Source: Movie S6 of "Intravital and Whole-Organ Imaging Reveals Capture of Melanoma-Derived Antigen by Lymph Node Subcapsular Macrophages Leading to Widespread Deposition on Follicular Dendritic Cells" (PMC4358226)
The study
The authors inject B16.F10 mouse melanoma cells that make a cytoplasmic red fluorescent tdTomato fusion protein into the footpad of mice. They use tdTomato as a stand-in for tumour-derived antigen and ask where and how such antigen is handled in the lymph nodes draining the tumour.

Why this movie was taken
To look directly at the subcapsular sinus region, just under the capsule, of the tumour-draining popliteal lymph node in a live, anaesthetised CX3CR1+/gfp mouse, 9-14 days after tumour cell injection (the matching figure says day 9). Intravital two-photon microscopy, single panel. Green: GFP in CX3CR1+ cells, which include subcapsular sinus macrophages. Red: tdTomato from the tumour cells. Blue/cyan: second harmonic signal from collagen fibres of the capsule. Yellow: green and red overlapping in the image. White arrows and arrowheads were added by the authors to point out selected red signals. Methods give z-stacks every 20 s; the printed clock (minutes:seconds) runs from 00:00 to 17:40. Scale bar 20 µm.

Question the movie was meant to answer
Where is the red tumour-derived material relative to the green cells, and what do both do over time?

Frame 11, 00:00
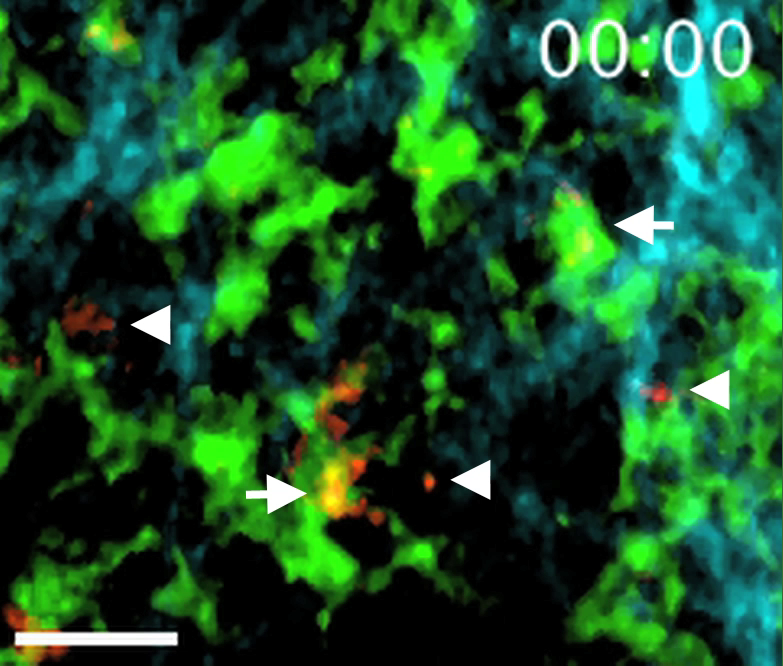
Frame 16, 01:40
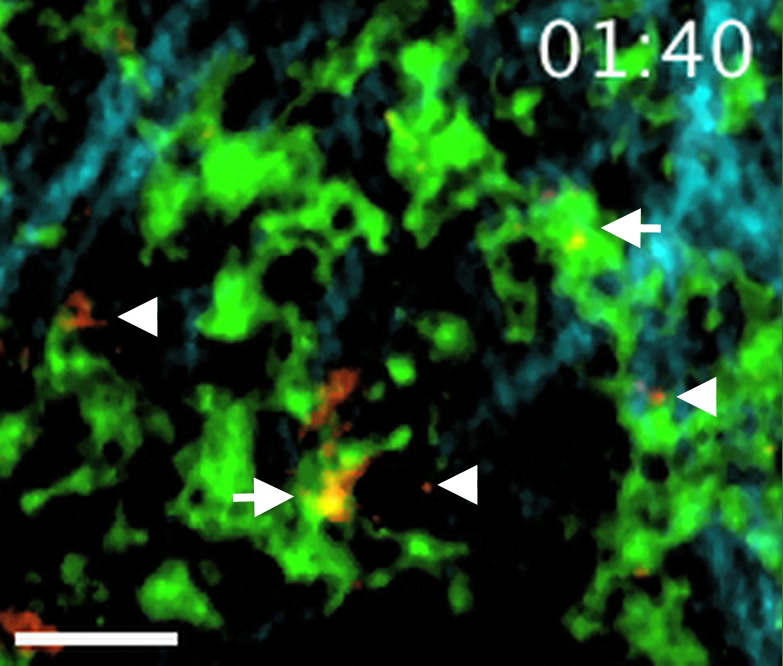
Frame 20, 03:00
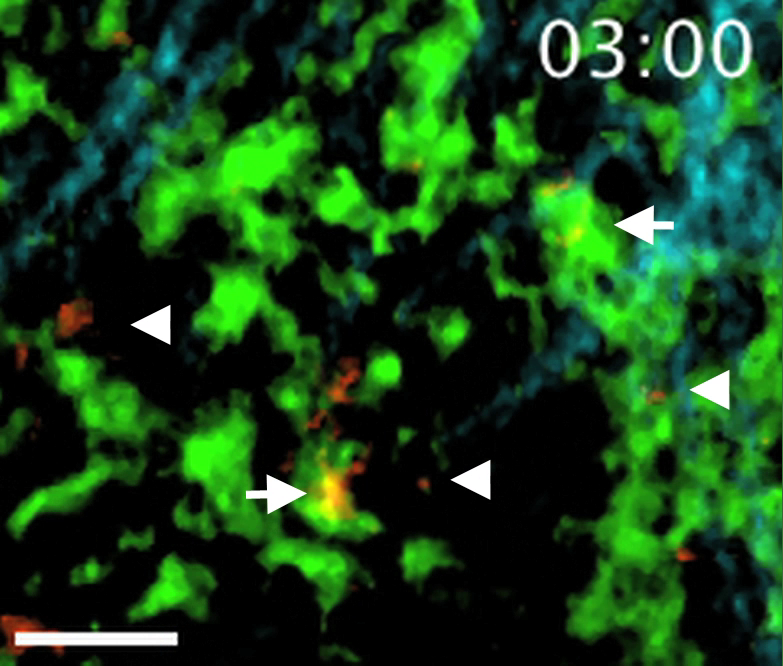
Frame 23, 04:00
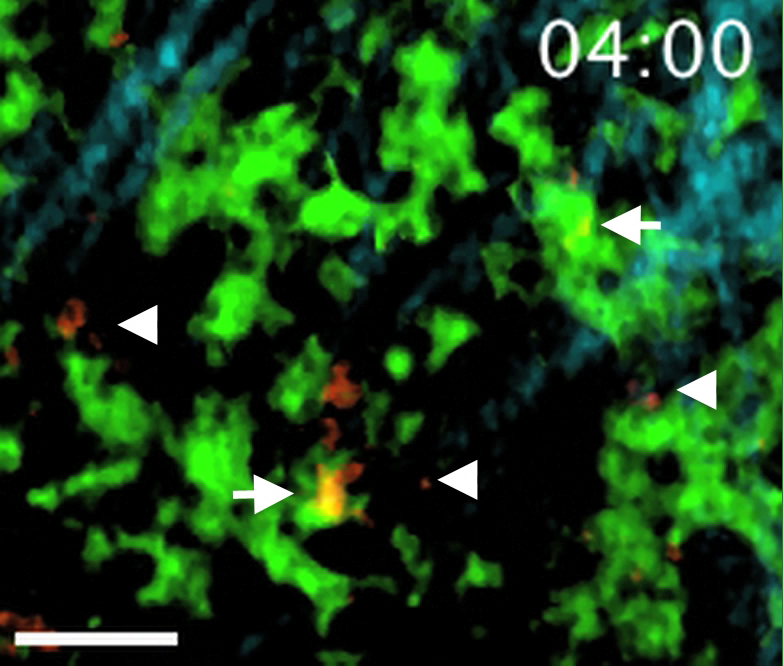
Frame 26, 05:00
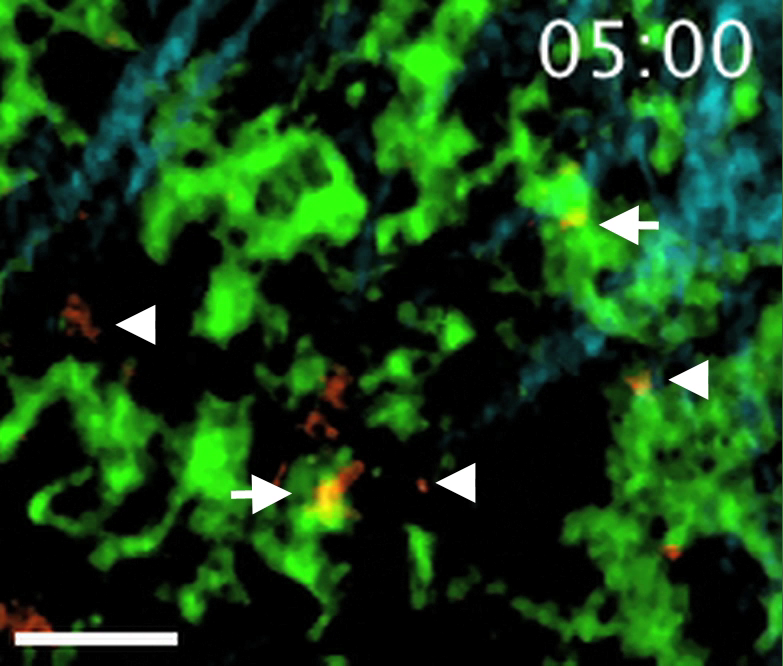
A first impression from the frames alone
Tumour material that CX3CR1-GFP cells leave behind lies at the end of a thin collagen strand. Frames: a faint second harmonic strand runs down from beneath the right-hand upper body toward the ragged tdTomato material. It is faint early (00:00, 01:20-02:20) and clearest late (15:00, 16:00-17:40), when it ends at or very near the material. The material changes outline and fades in and out but keeps its place, mostly outside GFP. From about 09:20 to 13:00 the right-hand upper body also extends a tapering process along nearly the same line. Knowledge: collagen strands in lymph nodes can cross the sinus or form the core of conduits, wrapped by unlabelled stromal cells. Inference: matrix or its stromal sheath may retain this antigen independently of CX3CR1-GFP cells and resist their tugging. The notes suggested matrix tethering for another speck but did not link this piece to a strand.

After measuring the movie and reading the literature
Collagen strand slides past tumour material; no tether
In one mouse lymph node a thin collagen strand seems to end at a scrap of tumour material, but the strand's visible end moves as the collagen signal fades and returns, and it slides sideways with all the other collagen while the scrap does not follow, so the movie gives no support for collagen holding the scrap.

What could not be tested comes first: without the original z-stacks, nobody can say whether the strand and the tumour scrap lie at the same depth. There is one strand, one scrap and one movie, and the paper's five other movies list no collagen channel.

The first reader saw a thin collagen strand running down to a ragged scrap of tdTomato and proposed that matrix or its stromal wrapping retains the scrap. Both objects are real. The strand stands 25-46 grey levels over a background of 3-8 late in the movie. The scrap keeps its place for 17 minutes, mostly outside visible GFP, although it loses most of its signal and partly recovers.

The strand has no fixed end. It touches the scrap in 5 of 12 time windows, early and late; in between the visible gap widens to 12.8 µm. Total collagen signal drops from 34 to 5 grey levels and returns to 24 over the same time, and the strand brightens with far capsule fibres (r=0.93, 0.96). The moving end is thus best read as a visibility limit. The scrap shares none of the strand's fast brightness changes (-0.03).

The strand also slides. From frames 15-18 to 57-62, 8 of 8 collagen boxes, with fibres at 47 to 121 degrees, move right by 22 px, while 4 of 4 red landmarks move left by 6-8 px. The strand slips about 3.5 µm past the scrap, which does not follow. A taut tether would not allow this. That the capsule moved over the sinus as the depth drifted is my inference; a channel-alignment fault would also give a uniform shift, and then the slip would say nothing about a tether.

Some measurements favour the first reader. Compared with positions within 10 µm, late overlap is above chance (p=0.034), though it is not early (p=0.59); over the whole field p=0.22. These windows were chosen after seeing the alignment. A second strand shares some fast brightness with the scrap (0.36).

The GFP process lies on the strand line but stops 10-13 µm short.

The source paper reports free and macrophage-held material just below capsular collagen and shows this field in Figure 5A, with no fibre link in what I read. Collagen in the sinus can retain an engineered adhesive vaccine, so the idea is plausible in general. What holds this scrap, perhaps an unlabelled cell, remains unknown. I judge the apparent tether a projection and focus effect, about 80%.

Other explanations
1. Matrix or its stromal sheath holds the piece (first reader). For: touching in 5 of 12 windows; local overlap p=0.034 late; piece mostly outside GFP. Against: 3.5 µm slip with the piece not following; no shared fast brightness change; 0 of 3 other measured red pieces enriched on SHG (p<0.1 in no window). A slack tether or unseen deeper fibre is not excluded. About 5%.
2. The uniform SHG shift is a display or channel-alignment fault, not tissue motion. For: it is very uniform (8 of 8 boxes). Against: gradual, and no reason for one channel to drift is given. If true, the slip is no evidence against a tether, and the apparent strand-piece relation is not reliable either. About 10%.
3. Parallax of tilted fibres passing through the stack. Against: fibres at 47 to 121 degrees shift alike. About 5%.
Compatible with any of these, on what holds the piece: an unlabelled cell (sinus endothelium, dendritic cell) or a GFP process below display threshold. Slow brightness follows the host cluster (0.82; fast 0.41), but bleaching or drift would give this too. Cannot tell.

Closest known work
Nearest opened: PMC11602686 (passages): a tannic-acid coated nanovaccine binds and follows collagen I in the subcapsular sinus and conduits; same idea of collagen retaining antigen, but an engineered adhesive, not tumour fragments. PMC4358226 (source, passages): same movie, free and macrophage-associated material below capsular collagen, no tether. PMC9251010 (passages): reticular lymphatic endothelium and medullary sinus macrophages form a mesh that captures tracers; other sinus region, cells not a fibre. PMC11661310 (passages): lymphatic endothelium archives antigen; other antigen and time scale. PMC10397209 (opening seen in search only): vesicles of carcinoma-associated fibroblasts bind matrix; not lymph node. What is left as new here: nothing supported.

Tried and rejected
Red bleed into the SHG channel as the cause of overlap: unlikely, since red pixels carried SHG in 0.00-0.07 of cases in frames 18-43; the small speck may be an exception, with overlap in some windows (p=0.14 at best). A fixed-axis strand trace (-0.25 with the red) was misleading because the strand moves; replaced by a ridge trace. A first test of the right capsule gave only +2 px (fit 0.65); arrows and clock had been set to zero there, and with proper masking it gives +22 px (fit 0.96). A second strand shares some fast brightness with the piece (0.36, slow 0.65), which is against a clean separation of red and SHG. Strand registration in frames 20-54 is poor (0.50-0.85), so slip rests on early and late windows. GFP registration is weak early (0.56-0.60) and not used. Frame 46 is a dim outlier, left out of correlations.

